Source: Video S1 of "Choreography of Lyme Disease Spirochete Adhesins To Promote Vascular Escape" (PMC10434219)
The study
The authors use intravital microscopy in living, anaesthetised mice to study how the spirochete Borrelia burgdorferi leaves the bloodstream around the knee joint, and test whether particular bacterial surface adhesins act in this process. Neutrophil adhesion to the vessel wall is their readout of endothelial activation.

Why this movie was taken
It is the uninfected control, paired with a movie of an infected mouse. The field shows the peripheral knee joint vasculature, including a postcapillary venule. Vessels are blue (Alexa Fluor 647 anti-PECAM-1/CD31, an endothelial marker); neutrophils are red (PE anti-Ly6G). The mouse is probably Cd1d-/- (lacking invariant NKT cells) and injected with PBS, as in the related experiments, but the movie legend does not say so. Single panel. Scale bars 50 µm. The printed clock runs from 0 to about 33.9 s over 248 frames; the legend instead says about 24 s, acquired at eight frames per second. In the authors' scoring, a neutrophil counts as adherent if stationary for at least 30 s.

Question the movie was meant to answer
Without infection, how many neutrophils are seen in the vessels, and how do they behave over the recording?

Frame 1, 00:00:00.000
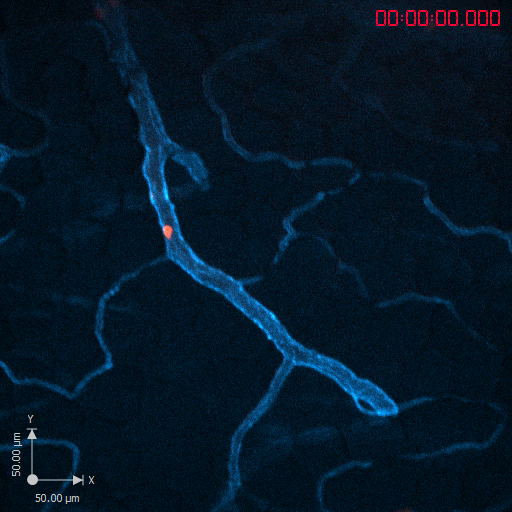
The joint's microcirculation drains here from thin capillaries into a postcapillary venule, the segment where leukocytes usually leave blood. Anti-PECAM-1 outlines the endothelium: the venule, roughly 17–20 µm wide, shows two bright walls where the endothelial sheet is seen edge-on, and capillaries only several micrometres across join it or wind nearby. Some seem to end abruptly, probably because they leave the focal plane.

In other venules, resting endothelium displays few adhesion molecules, so most neutrophils pass in the flow. Inflammatory signals raise selectins, which let neutrophils tether and roll, and chemokines with integrin ligands such as ICAM-1 then arrest them. Neutrophil adhesion therefore reports endothelial activation, and this uninfected mouse sets the baseline against which infection is judged.

At this moment the venule looks quiet. One distinct Ly6G-positive neutrophil lies against the venule wall, close to a capillary junction; flow direction cannot yet be read. Two fainter Ly6G patches beside the venule's upper end, and one in the upper right-hand tissue, may be other cells out of focus. The neutrophil's compact outline suggests it is rolling slowly or held, since a free-flowing cell would probably smear during the exposure, but one frame cannot separate these, and adherence requires 30 s without movement.

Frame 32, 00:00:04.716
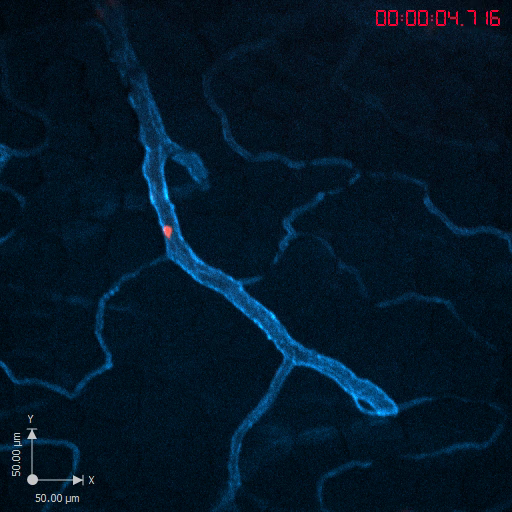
The neutrophil is being held at the venule wall rather than rolling along it. In other venules rolling neutrophils usually cover several to tens of micrometres each second, yet over 4.7 s this cell creeps by less than about 2 µm, still compact and Ly6G-bright.

Its quick shifts of 3–6 µm toward the venule's upper end and back are not its own. A small fixed mark on the venule wall, seen in the Ly6G channel, and the faint patches at the venule's upper end jump at the same moments, so the whole joint tissue is pulsing about every 0.4 s. Breathing could set that rhythm, or a faster heartbeat caught too sparsely. The PECAM-1 outline cannot show this movement because that channel is not retaken during the interval.

Relative to the wall, then, the cell is nearly still. A few selectin or integrin bonds probably hold it, though a cell resting in near-stagnant blood would look alike. The interval is far short of the 30 s adherence criterion.

No second distinct neutrophil appears in the venule. The faint Ly6G patches at its upper end and in the upper right-hand tissue stay put, so neutrophil recruitment still looks slight.

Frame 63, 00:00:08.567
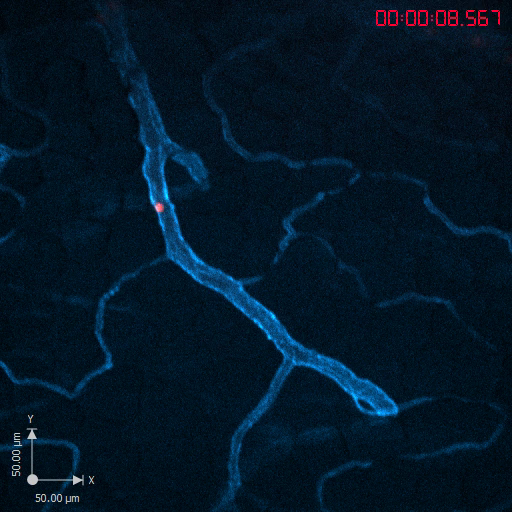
The neutrophil has come loose from its holding point and now travels along the venule wall, most likely by rolling. Apart from the tissue's steady pulse, which it shares with fixed marks nearby, it creeps only a few micrometres until about 6.4 s. It then moves about 8 µm in 0.35 s, near 20 µm/s, and continues at roughly 10 µm/s, covering about 26 µm in all, always away from the capillary junction. It stays compact and close to the same wall, as expected if selectin bonds break at its rear while new ones form ahead. Drifting in sluggish blood could look similar.

Such an easy release makes firm integrin arrest unlikely, and the cell fails the 30 s adherence criterion. Its course suggests that blood drains toward the venule's upper end.

No other distinct neutrophil enters the venule. In the upper right-hand tissue, however, a faint, blurred Ly6G-positive body enters from the edge of the field at about 6 s and advances some 30 µm, with a second appearing behind it. They are probably neutrophils moving along a vessel outside the focal plane, so the venule is not the only route carrying these cells.

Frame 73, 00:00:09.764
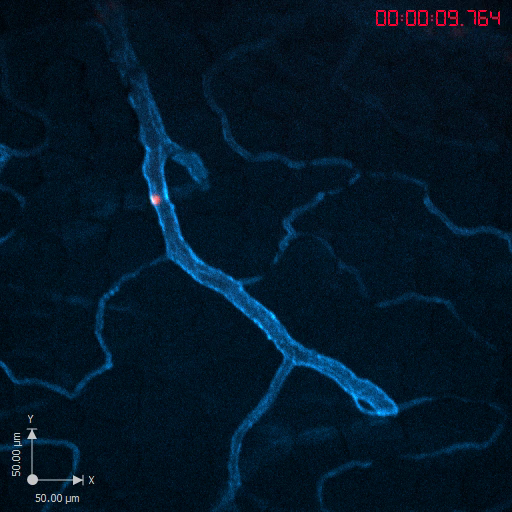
The neutrophil still advances along the venule wall, but more slowly and with a pause, as expected of rolling on a few short-lived bonds. It gains about 4 µm by 8.9 s, stays nearly still for around half a second, then gains 2–3 µm, a net 6–7 µm near 5 µm/s.

Its sharp backward steps belong to the joint, not the cell: the fixed Ly6G patches at the venule's upper end make the same jumps of several micrometres. Once this shared pulse is set aside, no reversal relative to the wall is evident, so the blood need not be oscillating. Rolling on selectin bonds, in which pauses and advances alternate, explains the course simply. Passive drift in very slow blood is not excluded, because blood speed itself is not seen.

No other distinct neutrophil enters the venule. The leading out-of-focus Ly6G-positive body in the upper right-hand tissue moves another 20 µm or so along its path, and the second waits near the field's edge. The venule itself still gives no sign of endothelial activation.

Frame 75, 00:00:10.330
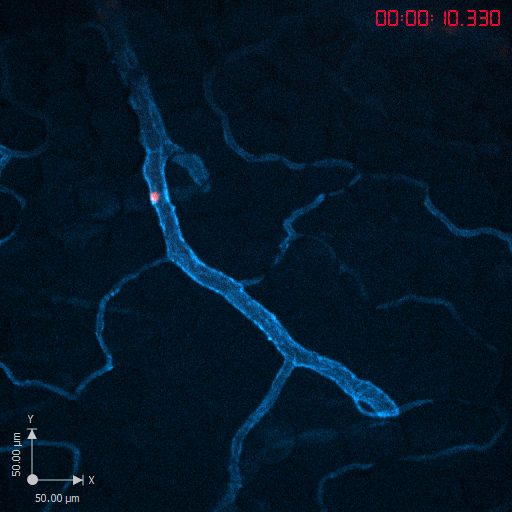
The neutrophil makes little secure headway, staying beside the same venule wall for this half-second. It ends about 3 µm farther from the capillary junction, which is no more than the tissue's own pulse can add or remove, so the step cannot be credited to the cell.

The PECAM-1 outline changes: the lower venule and neighbouring capillaries appear displaced by a micrometre or two, and some have changed focus. This is the first fresh view of the endothelium since the recording began, so the difference may have built up at any time over 10 s, or reflect the phase of the pulse when it was taken. It is not evidence of a sudden muscle twitch or deep breath now. The endothelium otherwise keeps the same layout and width.

A pause between brief selectin bonds and a lull in sluggish blood both fit, and this interval does not choose between them.

No second distinct neutrophil joins it. The two faint Ly6G patches beside the venule's upper end have not shifted beyond the pulse, so the uninfected endothelium still shows little recruitment.

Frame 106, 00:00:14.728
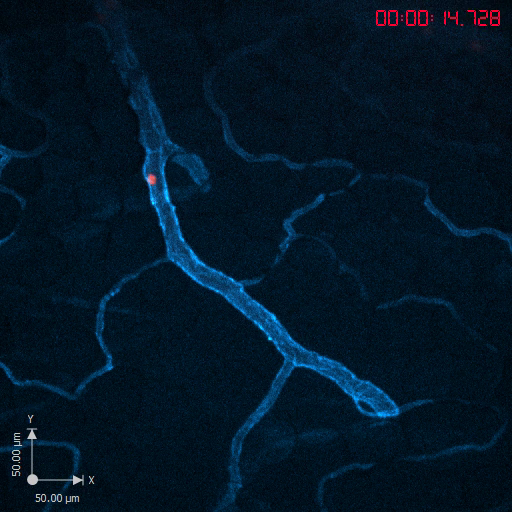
The neutrophil resumes slow travel along the same venule wall, moving in two gears and then stopping. It creeps at about 2–3 µm/s until nearly 13 s, covers roughly 12 µm over the next 1.5 s, and stops by about 14.5 s. The net gain is about 18 µm in 4.4 s, near 4 µm/s. Brief backward jumps recur throughout, but fixed Ly6G marks in the tissue make them too, so they do not show reversing blood.

In exteriorised cremaster venules, blood at the centreline runs near 1,400 µm/s and leukocytes rolling on P-selectin average about 33 µm/s (PMC3102115). This cell is slower than typical rolling, so either wall bonds brake it strongly or flow here is unusually slow. Its compact shape, closeness to one wall and change of pace suit slow rolling, probably on selectins; flow speed was not measured. Integrin arrest remains unlikely while it keeps moving.

No second neutrophil enters the venule. In the upper right-hand tissue, the second out-of-focus Ly6G-positive body follows the first along the same path, covering nearly 30 µm. Two cells on one track strengthen the case for an unfocused vessel there.

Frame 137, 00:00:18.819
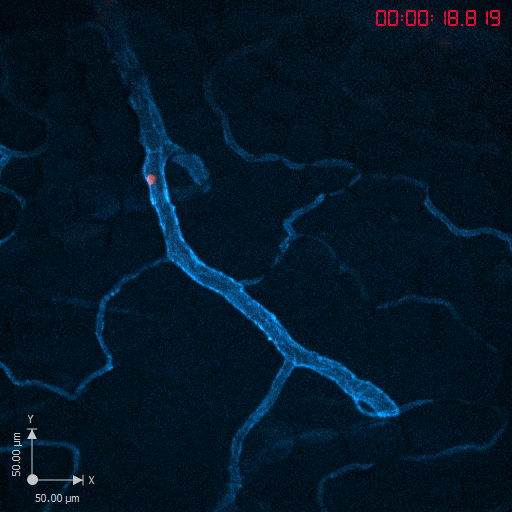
The neutrophil has stopped travelling and is probably tethered again to the venule wall, just short of the next side-branch junction. Over 4.1 s it ends within about a micrometre of where it began. The brief slips of several micrometres toward the venule's upper end and back keep the tissue's roughly 0.4 s pulse and are shared by fixed Ly6G marks, so relative to the wall the cell is essentially still.

An abrupt stop after seconds of travel fits new wall bonds, probably selectin-mediated, or a local chemokine signal beginning to engage integrins. Blood slowed where the side branch meets the venule could also hold a cell without bonds. The pause is too short to count as adherence.

In the upper right-hand tissue, the second out-of-focus Ly6G-positive body drifts roughly 30 µm, at about 7 µm/s, along the path taken by the first, which is now farther ahead. Both are probably neutrophils moving slowly in a vessel outside the focal plane. No new neutrophil enters the venule, so recruitment stays sparse there.

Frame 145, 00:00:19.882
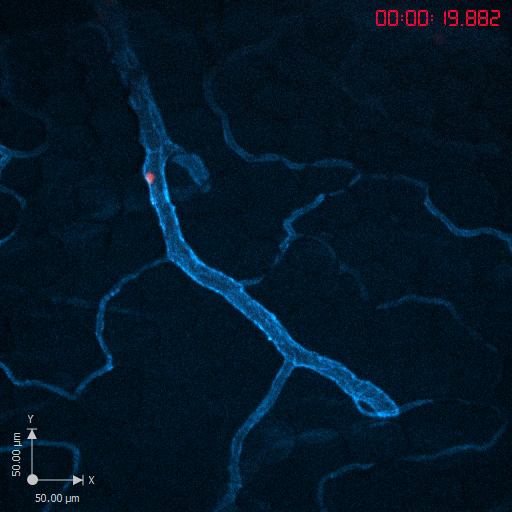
The neutrophil remains held at the same stretch of venule wall. Within this second it makes no measurable progress; its slip of several micrometres toward the venule's upper end and back is another beat of the tissue's pulse, so even that movement is not evidence of a loose tether.

The pause has now lasted about 5 s, much like the one at the start. A cell that stops, stays nearly still against the wall and keeps its compact outline favours a few wall bonds, probably selectin-mediated, over free drift, although a patch of near-stagnant blood is not excluded. Firm integrin arrest is not shown: the hold is far short of 30 s.

No other neutrophil joins it in the venule. The two faint Ly6G patches beside the venule's upper end have stayed in place since the beginning, and could be out-of-focus cells that are not moving. The sharply focused part of this uninfected endothelium still shows minimal recruitment.

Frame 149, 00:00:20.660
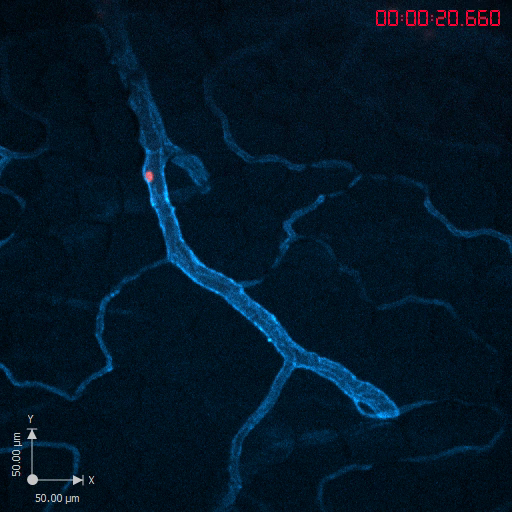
The neutrophil stays at the same stretch of venule wall, making less than about a micrometre of true progress. The rapid slip and fall-back of several micrometres follow the tissue's roughly 0.4 s pulse, which the cell has shared throughout, so they say nothing about how tightly it is bound. Breathing could drive that pulse, and a faster heartbeat sampled at this frame rate could mimic it.

The PECAM-1 outline appears shifted by one to two micrometres with a slight change of focus. This is a fresh view of the endothelium after about 10 s without one, so the shift need not have happened now.

After nearly 6 s of near-stillness, weak wall bonds, probably selectin-mediated, and a cell resting in very slow blood both remain possible. Wall bonds seem likelier because the cell rolled up to this spot and then stopped.

The out-of-focus Ly6G-positive body in the upper right-hand tissue drifts a few micrometres more. No second neutrophil enters the venule.

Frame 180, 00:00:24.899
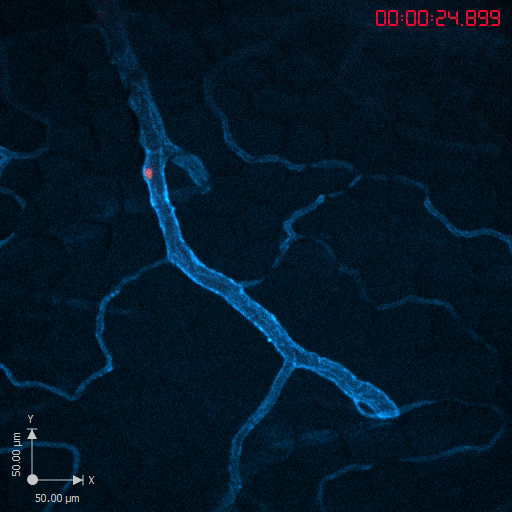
The neutrophil stays restrained beside the side-branch junction, now for about 10 s, yet it still creeps. It gains only about 3 µm toward the venule's upper end in 4.2 s, below 1 µm/s. The quicker advances and retreats recur with the same 0.4 s rhythm as the tissue's pulse, so they are probably movement of the joint rather than of the cell against its wall.

Such slow creep suits a few wall bonds, probably selectin-mediated, that break and re-form slightly farther along, or early partial integrin engagement. Blood slowed where the side branch meets the venule could hold a cell here without bonds, so the cause is unresolved. The 30 s adherence criterion is still unmet.

In the upper right-hand tissue, the leading out-of-focus Ly6G-positive body leaves through the top of the field at about 24 s. The second continues along the same path until the printed clock hides it. Their passage in file again suggests neutrophils in an unfocused vessel. No second neutrophil enters the venule.

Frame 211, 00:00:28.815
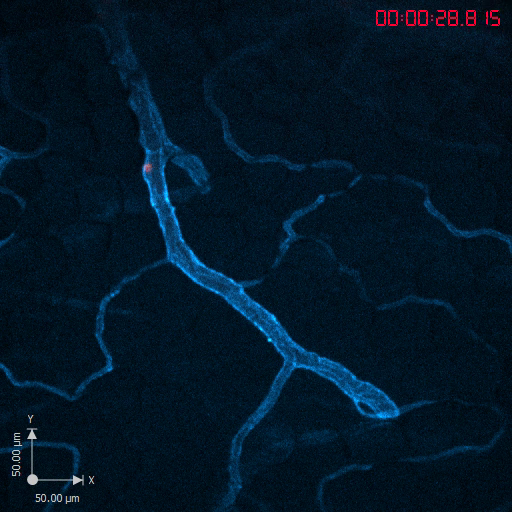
The neutrophil's hold on the venule wall loosens and it begins to travel again. For nearly 2 s it creeps only about 1 µm, then from about 26.7 s it gains roughly 8 µm toward the venule's upper end in 2 s, near 4 µm/s, the pace it kept before the pause. The net gain is about 9 µm, bringing it toward the mouth of the side branch. Brief lunges and fall-backs on top of this keep the tissue's 0.4 s rhythm, and are probably the joint pulsing.

Release after about 12 s of near-stillness argues against a firm integrin anchor. A few weak bonds, probably selectin-mediated, giving way would explain it; a change in slow local flow would look similar. At 28.2 s its Ly6G signal overlaps the wall, as the pulse shifts its position and focus; it returns inside, so this is not emigration.

The cell is dimmer than at the start, but the fixed faint Ly6G patches at the venule's upper end have faded too, so bleaching is the likeliest cause.

In the upper right-hand tissue an out-of-focus Ly6G-positive body emerges beyond the clock at about 27 s and moves on. No second distinct neutrophil joins the cell in the venule.

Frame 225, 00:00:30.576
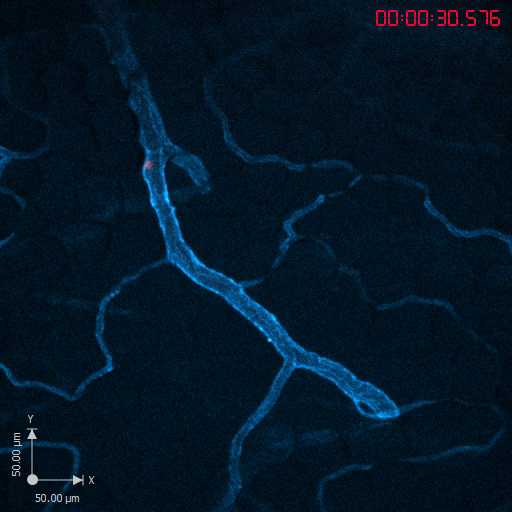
The neutrophil slows again beside the side-branch junction, gaining only 1–2 µm along the venule wall in 1.8 s. Its regular strokes of several micrometres continue the pulse seen since the start. That pulse recurs about every 0.4 s and some strokes are larger or better sampled than others, so an apparent cycle of 0.9 s is probably two beats. Earlier, fixed marks in the tissue moved with the same rhythm; they are now dim, but the simplest reading is still movement of the joint rather than blood tugging at the cell.

The Ly6G signal strengthens and overlaps the wall at each stroke, then fades on return. The tissue is therefore probably carried through the focal plane with each beat, so this is not evidence that the cell is changing its contact with the wall.

Slow creep after a short run suits intermittent wall bonds, probably selectin-mediated; very slow blood is not excluded.

The recording now exceeds 30 s, but this cell has travelled, so it does not count as adherent. By contrast, two faint, out-of-focus Ly6G patches beside the venule's upper end have stayed put throughout and could be adherent neutrophils, tissue-resident cells or autofluorescence. No second distinct neutrophil joins the moving cell.

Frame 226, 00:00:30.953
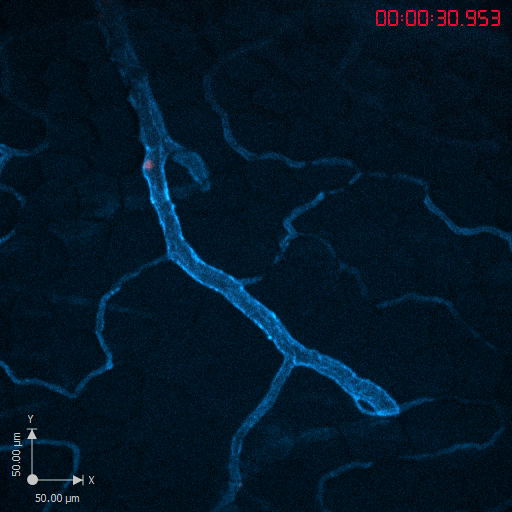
The neutrophil makes no clear headway beside the side-branch junction, so this short interval says little new about its hold on the wall. Its more compact Ly6G signal is probably the return stroke of the tissue's pulse rather than a change in the cell.

The PECAM-1 outline looks displaced by about 2 µm and some fine capillary segments dim as their depth differs. As at 10.3 and 20.7 s, this is a newly taken view of the endothelium, replacing one about 10 s old. The 10 s spacing is therefore set by the recording and is not a rhythm of breathing, muscle twitching or vessel wall. Venule width is unchanged within about a micrometre among the four available views, giving no support for vasomotion, although changes between them would be missed.

A small Ly6G-positive spot appears beside the lower tributary, where none was visible just before. It could be a second neutrophil arriving, and one frame cannot show whether it is moving.

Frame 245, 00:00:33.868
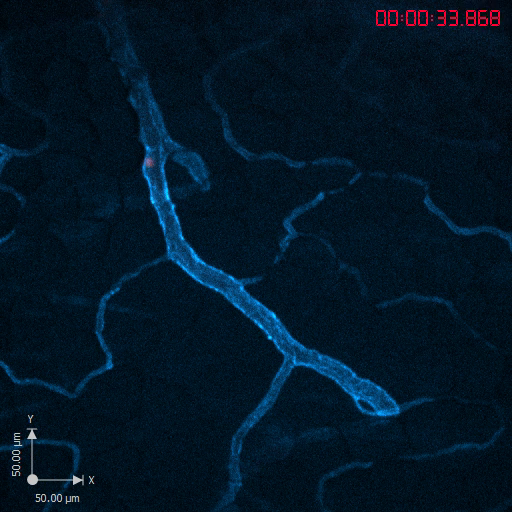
The neutrophil ends the recording still creeping along the venule wall, gaining about 3 µm toward the venule's upper end in 2.9 s and drawing level with the side-branch junction. The tissue's 0.4 s pulse continues, moving its image by several micrometres with each beat. Slow progress near 1 µm/s suits a few wall bonds breaking and re-forming, probably selectin-mediated; drift in very slow blood is not excluded. The fixed Ly6G patches at the venule's upper end have faded in parallel with the cell, so its dimness is probably bleaching.

The Ly6G spot beside the lower tributary is not noise. It blurs, brightens and moves steadily away from that vessel, covering some 50 µm by 33.9 s, as an out-of-focus neutrophil in another vessel might.

Overall, one distinct neutrophil moved about 75 µm along the venule in runs and pauses, always in one direction once the tissue's pulse is set aside. It was never stationary for 30 s. Two faint patches at the venule's upper end did stay in place, but they are too blurred to score. The sharply seen endothelium shows no adherent cell, consistent with little activation in this uninfected field.

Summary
Capillaries feed a postcapillary venule, whose endothelium controls neutrophil recruitment by displaying adhesion molecules. PECAM-1 labelling marks the vessels but does not report activation. One distinct Ly6G-positive neutrophil stayed close to one venule wall throughout. It was nearly still until about 6.4 s, then rolled or drifted away from a capillary junction, at first near 20 µm/s and then more slowly, until about 14.5 s. It paused for some 12 s just short of the next side branch, creeping below 1 µm/s, moved about 8 µm between 26.7 and 28.8 s, and crept on to the junction. It ended about 75 µm from its start. The back-and-forth steps of several micrometres are a tissue pulse of about 0.4 s, which fixed marks share wherever they are bright enough to follow; no true reversal of the cell is evident. Slow rolling on a few wall bonds, probably selectins, explains the runs and pauses. Very slow blood could also contribute. The cell did not emigrate. Vessel width is similar in the only four views taken of the endothelium, at 0, 10.3, 20.7 and 31.0 s.

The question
Only one neutrophil was distinct in the venule. It moved in runs and pauses along the wall and never stayed stationary for 30 s, so it did not meet the adherence criterion. The frames at 0, 9.764, 19.882, 28.815 and 33.868 s show its successive positions.

It was probably not the only neutrophil in the field. At least two out-of-focus Ly6G-positive bodies crossed the upper right-hand tissue in file from about 6 s to 30 s, and another moved away from the lower tributary after 31 s. Two faint patches beside the venule's upper end stayed in place throughout; they might be adherent cells, but are too blurred to score.

The movie therefore answers clearly for the focused venule and less so for the total. Its clock runs to 34.3 s; the legend's 24 s matches the infected movie instead. In that paired movie, roughly 30 bright Ly6G-positive objects fill the vessels at once, against one here at the same brightness cutoff. That contrast supports low recruitment in this uninfected field, from one field each.

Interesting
1. The neutrophil's apparent reversals are shared with fixed marks, so the joint pulses by 3–5 µm at about 2.4 beats per second. I am confident of the shared movement up to about 20 s; later the marks are dim, but the cell keeps the same rhythm. Breathing near 140 per minute, or a faster heartbeat sampled too sparsely, could drive it. Recording both while imaging faster would separate them.

2. The neutrophil stopped abruptly near the side branch and stayed for about 12 s before moving on. Disturbed flow or local adhesion molecules might favour retention. This is speculative from one cell. Mapping many cells with flow velocity, with and without P-selectin blockade, would separate the two.

3. The PECAM-1-labelled endothelium encloses a small gap, about 10–15 µm across, at the venule's lower end, present in all four views. It could be a tissue pillar, perhaps from vessel splitting, or simply two vessels joining. The gap is clear; its origin is a guess. A z-stack with a plasma tracer would define it, and imaging over days would show whether it enlarges.

